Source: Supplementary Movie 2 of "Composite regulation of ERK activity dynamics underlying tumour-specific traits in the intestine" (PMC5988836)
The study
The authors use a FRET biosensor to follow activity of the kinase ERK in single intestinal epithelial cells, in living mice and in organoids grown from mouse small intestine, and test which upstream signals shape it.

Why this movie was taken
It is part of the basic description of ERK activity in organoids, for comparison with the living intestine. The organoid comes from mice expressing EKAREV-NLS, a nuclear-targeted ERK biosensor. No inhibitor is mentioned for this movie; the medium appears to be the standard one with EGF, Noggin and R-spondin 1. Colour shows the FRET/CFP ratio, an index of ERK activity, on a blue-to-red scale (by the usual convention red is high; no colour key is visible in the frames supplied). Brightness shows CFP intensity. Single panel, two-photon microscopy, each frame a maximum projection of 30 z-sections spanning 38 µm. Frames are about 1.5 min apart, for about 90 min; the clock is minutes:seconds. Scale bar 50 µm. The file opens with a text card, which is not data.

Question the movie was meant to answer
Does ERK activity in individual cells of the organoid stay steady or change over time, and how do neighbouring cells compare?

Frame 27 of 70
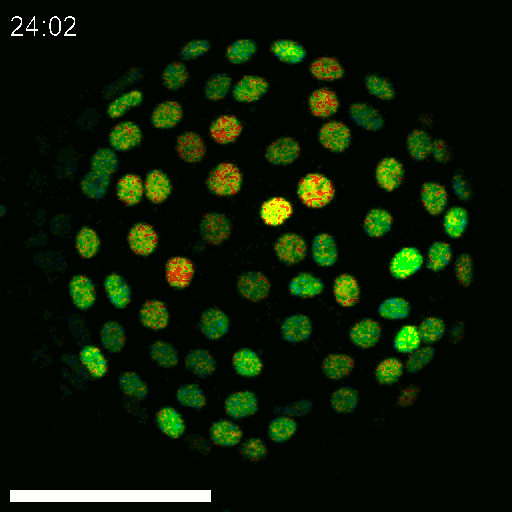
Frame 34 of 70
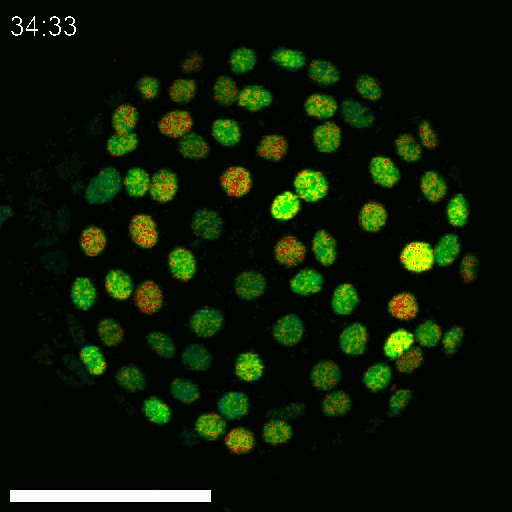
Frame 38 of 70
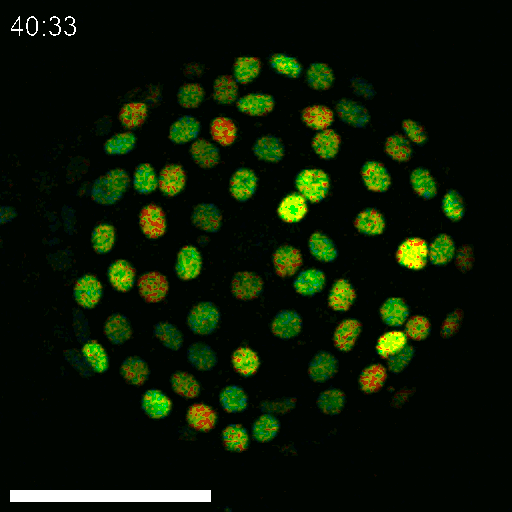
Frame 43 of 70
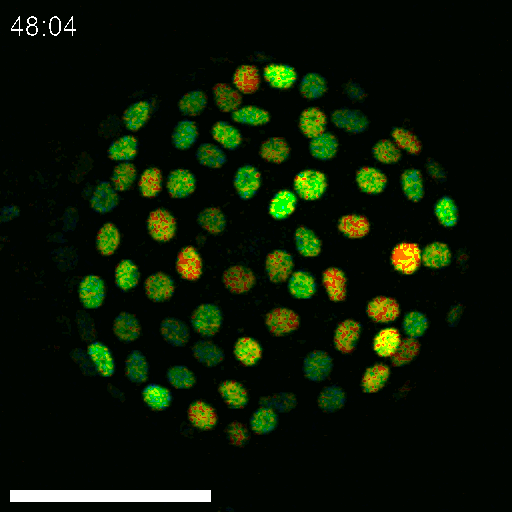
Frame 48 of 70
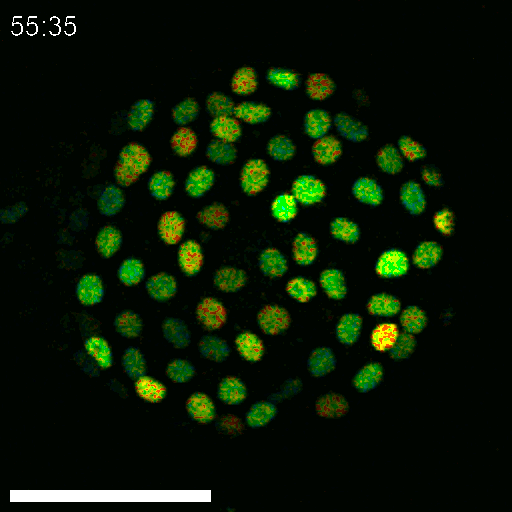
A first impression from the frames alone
One pair of cells moves against the tissue, and the larger cell's ERK is high mainly when the two nuclei are apart. Seen: measured roughly by eye on the close-ups, the two nuclei are about 12 µm apart until 19:31. They close to about 8 µm by 34:33, while the epithelium is still held at full stretch, and reach 6-7 µm by about 70 min. They then separate to about 9 µm between 75:06 and 79:37, while the tissue shrinks fastest. The larger cell is raised from about 15:01 to 28:32 and falls as the pair closes. It is only slightly raised at 49:34-52:34, when the spacing briefly opens a little. It jumps to a very high ratio at 81:07, just after the pair parts. Known: in other epithelia, cell stretch can raise ERK and ERK can raise contractility. Inference: local strain on one cell may gate its pulses even though tissue-wide size does not. Strong ERK near 28 min might also have driven the local contraction that closed the pair. This is one pair, chosen after seeing the movie, so it is only a lead.

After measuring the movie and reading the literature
Two cells touch; ERK link probably coincidence
In one mouse intestinal organoid two neighbouring nuclei drew together, stayed close for about 40 minutes and then parted, and the larger cell's ERK was high mainly while they were apart, but the other neighbouring cells we could track show no such link on average, so coincidence in a hand-picked pair is the likeliest account.

The first reader's description holds for this one pair. Two nuclei near the top of the organoid stayed about 12 um apart for 22 minutes, closed to 8 um by 35 minutes while the epithelium was stretched about 10% beyond its start, reached 6.7 um at 70 minutes, and parted to 9.5 um by 80 minutes as the tissue shrank. The bright nucleus is flattened against its partner, suggesting contact, though depth is not recorded. The larger cell's ERK was above threshold in 47% of frames at 9 um or more and none when closer.

Three results favour a real link. The larger cell ranks first of 24 inner cells for correlation between its ERK and its spacing to six neighbours once tissue scale is removed (r=0.59, shift p=0.07), third without that step. This is the only one of 43 pairs in which both cells follow their distance at r>=0.6. And its ERK was already raised before closing began, so ERK-driven closing is not excluded by order.

More weighs against it. In the 24 cells tested there is no general relation: 41 of 86 ordered pairs are positive, mean r -0.03, though a planted coupling of 0.3 is recovered. Pairs that close show no consistent sign (12 of 30 positive), and neighbouring pair 35-28 closes with the opposite sign. Slow signals leave about 10 effective samples, and strong correlations of either sign are common among cells. The larger cell's longest gap between pulses, 54 minutes, is matched or exceeded by 13 of 36 others. The pulse at 81 minutes belongs to a tissue-wide rise in 29 of 37 cells, beyond the 99.9th centile of shifted traces. The small bright cell did most of the closing (6 um against local flow), and the larger cell's ERK tends to lead its spacing, the wrong order for strain gating.

Chance overlap of a local rearrangement with an irregular pulse train is likeliest (about 65%, inference). Contact suppression or shared input, strain gating and ERK-driven closing remain untested: they need cell outlines, depth and inhibitors. Movies 1 and 3 could not test the idea.

The source paper plots these pulses (Figs. 3 and S2); I found no analysis of spacing. The nearest opened study, in bladder, links imposed stretch, read from nuclear spacing, to ERK. The late tissue-wide ERK rise, also a single event, is the better lead.

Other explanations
RIVAL 1: local strain gates the large cell's pulses (about 12%). For: first of 24 cells for local spacing, normalised; r to partner 0.63, to cell 17 0.48, to cells 28, 9 and 22 about 0.3; small ERK rise at the 51 min re-opening. Against: cells 32 (-0.45), 35 (-0.18) and 18 (-0.11) have the opposite sign; no general link; its lag peaks where ERK leads spacing by 3-6 min, r=0.65, the wrong order for strain gating; the partner did most of the closing. Cell area was not measured.

RIVAL 2: contact with this neighbour suppresses ERK in both, or both share a slow input (about 15%). For: ERK of the two cells correlates, r=0.59; both follow the distance, r=0.63 and 0.62, unique among 43 pairs. Against: the bright cell also correlates with distances to cells 35 (0.69) and 17 (0.77), pointing to a slow trend; 3 of 43 pairs have both r<=-0.3 and 2 have both >=0.3.

RIVAL 3: ERK in the large cell drove closing (about 5%). For: its ERK was already up from 15 min, before closing began at 22.5-24 min, so order does not exclude it; tissue-wide, spacing falls 0.9% in the 9 min after a pulse against +0.1 +-0.7% for shifted pulses, p=0.07, 57 pulses. Against: the 28.5 min peak came after closing started; the 3 min pulse was followed only by 13.1 to 11.8 um; the bright cell moved.

RIVAL 4: projection or a display artefact (about 3%). For: no z data, 2D tracks, quantised hue. Against: 6 um lateral motion, facing outline flattened; bright partner stays low (index 18) at 82 min; no repeated frames in the data; Fig. 3a shows the early red state.

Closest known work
Nearest opened: PMC5112504. In mouse bladder lining with the same type of ERK biosensor, distension raises ERK; internuclear distance rises up to 19%, and limiting this to 8% almost abolishes the response. Same: nuclear spacing set against ERK. Differs: imposed whole-tissue stretch, other organ.

PMC6387119 (opened, review): ERK waves control actomyosin contraction and cell density in MDCK sheets. Differs: waves in a flat layer.
PMC6220176 (opened): protrusions initiate ERK pulses in cultured cells. Differs: no neighbour spacing.
PMC9499537 (opened): ERK waves from dying cells followed by movement in human colonic monolayers. Differs: waves, 2D.
PMC6054609 (opened): crypt cells rearrange within two hours of ablation. Differs: injury, no ERK.
PMC7892579 (opened but nothing useful retrieved; abstract): mechanochemical model of ERK waves.

Left as new: only that one organoid pair closed against tissue strain while its ERK fell; no mechanism is shown.

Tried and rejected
Six-neighbour spacing against ERK with lags: null on average in 24 cells, but the large cell itself is at the top; planted couplings recovered. Pulse-triggered spacing: total -1.1% against -0.4 +-0.9% in shifted pulses (p=0.23), post-pulse part p=0.07. Nearest-neighbour version discarded as biased, since the neighbour is chosen at the pulse. Local spacing change against ERK change in the collapse: r=0.15, n=37. Uniqueness of the approach: 7 of 43 pairs come as close relative to start, but the 19-27 track ends on the wrong nucleus and 14-19 overlap, so this count is soft; 35-28 is real. Movies 1 and 3: uninformative. Correction: my first draft gave 17 of 37 cells with gaps of 50 min; the recount is 16 of 37 with 49.5 min or more. It also omitted the large cell's own high local-spacing correlation. Limits: 2D tracks, quantised hue, edge cells lost late, 24 inner cells from one organoid, pairs share cells.

